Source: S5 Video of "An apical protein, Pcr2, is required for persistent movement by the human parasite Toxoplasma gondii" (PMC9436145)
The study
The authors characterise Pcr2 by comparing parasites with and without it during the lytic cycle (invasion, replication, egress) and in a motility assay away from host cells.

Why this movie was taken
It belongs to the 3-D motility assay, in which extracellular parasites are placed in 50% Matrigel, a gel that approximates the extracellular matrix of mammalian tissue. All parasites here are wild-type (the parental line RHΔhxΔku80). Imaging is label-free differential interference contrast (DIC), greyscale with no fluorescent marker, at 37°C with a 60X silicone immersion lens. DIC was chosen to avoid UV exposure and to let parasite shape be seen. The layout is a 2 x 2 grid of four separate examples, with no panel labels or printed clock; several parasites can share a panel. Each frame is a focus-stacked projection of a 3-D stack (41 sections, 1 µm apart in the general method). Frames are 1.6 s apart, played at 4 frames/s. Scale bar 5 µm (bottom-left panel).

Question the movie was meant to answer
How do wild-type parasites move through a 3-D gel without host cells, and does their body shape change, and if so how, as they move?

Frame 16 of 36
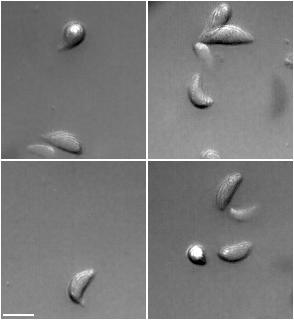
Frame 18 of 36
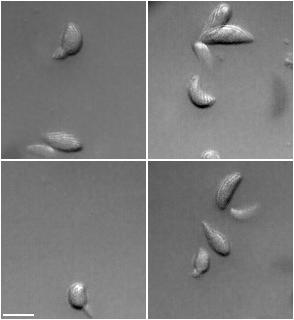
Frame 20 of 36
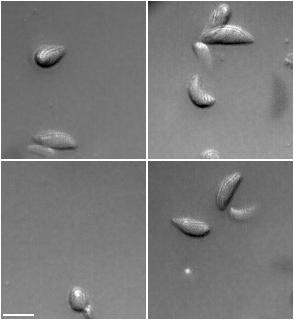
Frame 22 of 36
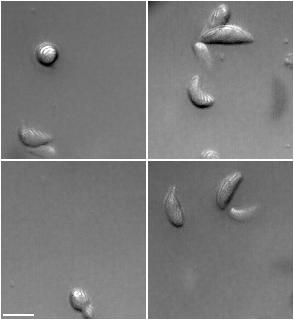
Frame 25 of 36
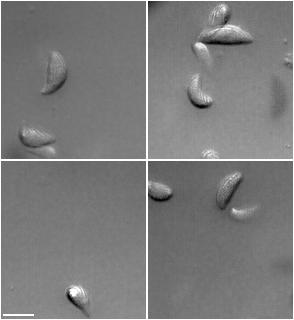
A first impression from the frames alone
A narrow passage that appears to fail and reverse. Seen: a thin tip emerges (17-18), fills into a bulge beyond a nearly fixed neck (19-24), then the bulge is gone within one 1.6 s interval (24-25). The broad part sits slightly farther back, and the cell then curls into a C. The same cell had passed a fixed waist quickly at 13-15. Established: gliding needs adhesins coupled to actomyosin, and stationary constrictions have been described in gels. Inference: front grip was lost and elastic recoil of the pellicle or gel pushed the front back through the ring. Completed passages here take one to three intervals, so prolonged dwell may mark failure. Tilt could hide the bulge.

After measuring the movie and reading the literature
A stalled parasite front pulls back in gel
One normal Toxoplasma parasite pushed its front past a narrow waist in a gel, stopped for about ten seconds, and then lost the waist and bulge while its visible tip moved back almost two micrometres, which looks like an abandoned passage, although tilting out of the picture plane could explain part of it.

Toxoplasma moving through a gel is pinched by a ring that stays still while the parasite passes. The first reader proposed that one wild-type parasite began a passage, stopped and was pushed back. The decisive test, depth in the original z-stack, cannot be run.

The sequence itself is there. A thin tip appears at frames 16-18, a bulge sits past a waist at 19-24, and a taper replaces both at 25. The S5 panel clips the front, but the same cell lies uncropped in S6 at frame n+123. There the front advances 2.4 µm, holds near 7.0-7.4 µm, then falls back 1.9 µm, 1.0 µm of it between 24 and 25, against drift below 0.08 µm. The fall starts a frame earlier and continues to 27, so it is not one snap.

Is it a retreat? From 22 to 26 the rear also moves back 0.77 µm while the front moves back 1.66 µm, and the former waist zone widens. That favours partial withdrawal, about 60%. Against it, roughly half of the change is shortening, area falls from 18.7 to 15.4 µm² and contrast rises. The same cell also took a similar bright tapered pose at frames 10-11 before a successful passage. Tilt or curling remains a serious rival, about 30%.

The cause is untested. Lost grip, elastic recoil and an opening ring are inferences; no force, adhesion or gel movement was recorded. Long dwell is not a sign of failure: about 10 s lies within the 1.6-56.2 s reported for wild-type passages.

This is one event in one cell, 1 of about 8 waisted passages picked out by eye in S5. S6 is the same cell, not a replicate; its coarse screen showed no second case among the tracks inspected. S7 trails cannot resolve it.

The paper illustrates this cell's earlier, completed passage, by appearance, in Fig 7A and attributes constrictions to small pores. It reports backward sliding and aborted invasion only for Δpcr2 in the passages I read. The nearest known work, PMC9839348, describes stationary constrictions and stalls; one apparent backing-out in wild type is what remains new. Related retreats are known at host cells and on flat surfaces.

I therefore score it as an unreplicated new case of known stalls and aborted constrictions, worth a dwell-and-outcome count in volume data.

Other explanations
1. Tilt or curling without true retreat, about 30%. FOR: shorter, smaller, higher-contrast projection; C shape from 27; similar pose at 10-11. AGAINST: rear moves back 0.77 µm along with the front; waist lost while the cell is still elongated at 25. A rotation combined with a small shift would fit nearly as well.
2. Active reversal of the motor, as in back-and-forth gliding on flat surfaces, about 7%. FOR: direction. AGAINST: only ~2 µm, no continued travel.
3. Overlapping parts of a bent cell, stacking or crop artefact, about 3%. AGAINST: bulge stable for six frames, uncropped in S6, no drift. Both movies come from the same stack projection, so S6 does not exclude a stacking artefact independently.
4. Damage or bleb: not favoured; outline stays smooth and striated.
Long dwell as a marker of failure: not supported. Dwell was about 10 s (roughly 7 intervals); published WT passages take 1.6-56.2 s including stalls.

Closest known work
Nearest: PMC9839348 (opened, keyword passages). Same: 3D constrictions stationary in the matrix, stalls, WT passage 1.6-56.2 s, mean 6.8 s, 188 constrictions in 99 parasites. Differs: no backward exit in the passages read; left as new is one apparent backing-out in wild type. Its videos were not viewed.
PMC9436145 (source, opened): backward sliding and aborted constricted invasion; differs in being Δpcr2, in or at host cells.
PMC5101828 (opened, passages): ΔMyoA parasites constricted at the host junction, about 40% abortive, with rearward thrust; differs because the host membrane supplies force.
PMC11631758 (opened, passages): back-and-forth gliding and bidirectional actin flow; differs by no waist, and not described in gel.
PMC3906025, PMC5473411, PMC5242020, PMC11934331: opened by keyword, no matching reversal found. Only openly licensed text was searched.

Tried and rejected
Crop artefact: removed by finding the cell uncropped in S6. Drift: rejected. Tilt: tested in part by rear/front displacement; weakened, not excluded. Dwell as marker of failure: rejected against published times. First S6 segmentation failed because panel borders were filled, redone. Not used: S5 segmentation near the panel bottom (truncated at row 312), widths after 25, and the 'area below 4.6 µm' and centroid columns of a check, which are contaminated by background. Screen of S6 for centroid reversals: 6 WT, 7 KO, 6 Comp flagged steps in 230, 190 and 153 moving steps, some from the same cell; two of the WT steps are this event. Sites inspected showed neighbour merges, rotation in z, or slow drift of a KO cell without a waist; not every flagged step was viewed and the screen is coarse, so no rate is given.

